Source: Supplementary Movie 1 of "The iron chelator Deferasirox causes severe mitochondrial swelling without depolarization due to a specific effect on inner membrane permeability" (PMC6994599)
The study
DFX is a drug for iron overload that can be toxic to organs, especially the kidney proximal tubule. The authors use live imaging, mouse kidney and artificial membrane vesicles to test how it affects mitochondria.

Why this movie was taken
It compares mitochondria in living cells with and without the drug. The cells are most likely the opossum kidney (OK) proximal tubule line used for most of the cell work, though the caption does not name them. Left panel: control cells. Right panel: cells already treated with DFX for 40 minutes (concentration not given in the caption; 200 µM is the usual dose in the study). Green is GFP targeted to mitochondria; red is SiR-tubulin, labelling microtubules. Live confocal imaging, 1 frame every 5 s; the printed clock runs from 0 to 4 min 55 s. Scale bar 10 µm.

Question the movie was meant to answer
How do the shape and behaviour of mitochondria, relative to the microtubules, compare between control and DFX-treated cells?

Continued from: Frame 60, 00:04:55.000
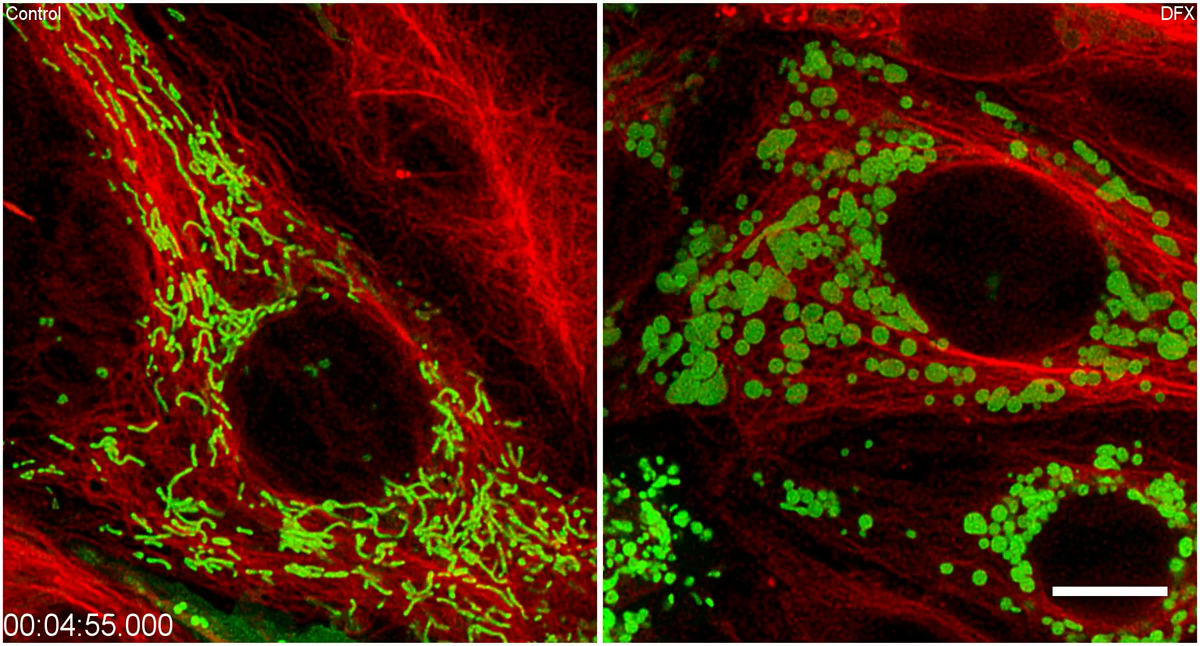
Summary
Mitochondria in these probable proximal tubule cells normally stay tubular through fission and fusion, are carried by motors along microtubules, and keep their matrix volume by controlling ion and water entry. From 0:00 to 4:55 the control mitochondria remained threads about half a micrometre wide, bending and sliding by a few micrometres at most along microtubule bundles.

After 40 minutes in DFX, mitochondria were already spheres, ovals and larger irregular bodies at 0:00, typically 1.1–1.3 µm across in the main cell and about a quarter of them 1.5 µm or more. That width exceeds what fission alone would leave, so the matrix has probably taken up water. Their size and GFP then held largely steady, without recovery or general rupture. They still deformed: a body left of the nucleus drew out an arm at 1:25–1:35, held it until 2:20 and lost it by 2:25, and a marginal teardrop lost its tail by 2:15. Two touching mitochondria at the upper cell edge became one smooth oval from 1:40, probably by fusion. A pair of small spheres jumped about 1.5 µm along a microtubule bundle at 3:20–3:25. Microtubules persisted throughout, so the tracks need not be lost for mitochondria to change.

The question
The movie answers clearly for shape and partly for behaviour. Control mitochondria are thin threads aligned with microtubules; DFX-treated ones are swollen and rounded, lying between persisting bundles. Any matched pair shows this, most simply 0:00 and 4:55. Movement is modestly lower in the main treated cell: 30-second displacements above 1 µm made up 0.9% of those tracked, against 1.9% in the control, and after allowing for organelle size the typical shift over four minutes was about 0.37 µm against 0.42 µm (0.51 µm around the control nucleus). That agrees in direction with the reduced mobility the authors describe, but it rests on one cell per condition, and short directed runs remain in treated cells. Persisting bundles need caution because taxanes, on which such tubulin probes are based, stabilise microtubules (PMC12701065). The onset of swelling was not filmed, and these labels report neither membrane potential, ATP nor permeability. In the study's companion recording, swollen mitochondria still hold the potential-sensitive dye TMRM and regain tubular shapes after iron is added, so swelling there is reversible and need not mean full depolarisation. Another compound, MitoQ, swells mitochondria in the same cell line before they depolarise, probably by making the inner membrane leaky (PMC5880956).

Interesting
First, swollen mitochondria extend and retract narrow processes (1:25–2:25, and briefly near 3:20), and one in a sparse cluster becomes a thread about 2.5 µm long by 4:55. Kinesin-1 pulls thin tubules from mitochondria in other cells, mostly at endoplasmic reticulum contacts (PMC7478960), so motors may still pull on organelles too bulky to move. I am confident of the shape changes, but not of their cause. Imaging faster with an endoplasmic reticulum label, with and without kinesin or dynein inhibition, would test this.

Second, small mitochondria seem to keep moving when large ones do not: the sphere pair at 3:20, and a narrow rod that leaves a packed group at about 1:00 and drifts some 3 µm by 2:25. Drag or crowding may set the limit rather than motor failure. This rests on two examples; tracking many mitochondria by size before and after DFX would test it. The two bright neighbours also differ, one keeping small, irregular mitochondria and the other holding clear spheres, so reporter level alone does not explain the variation.

Third, some swollen mitochondria enclose GFP-free pockets. The one in the oval below the nucleus stays about 0.9 µm wide from 0:00 to 4:55, with tubulin signal close to that of cytoplasm, so a cup or ring around cytoplasm is more likely than a matrix vacuole. Three-dimensional super-resolution with outer-membrane and cytosolic markers, followed by correlative electron microscopy, would settle it.

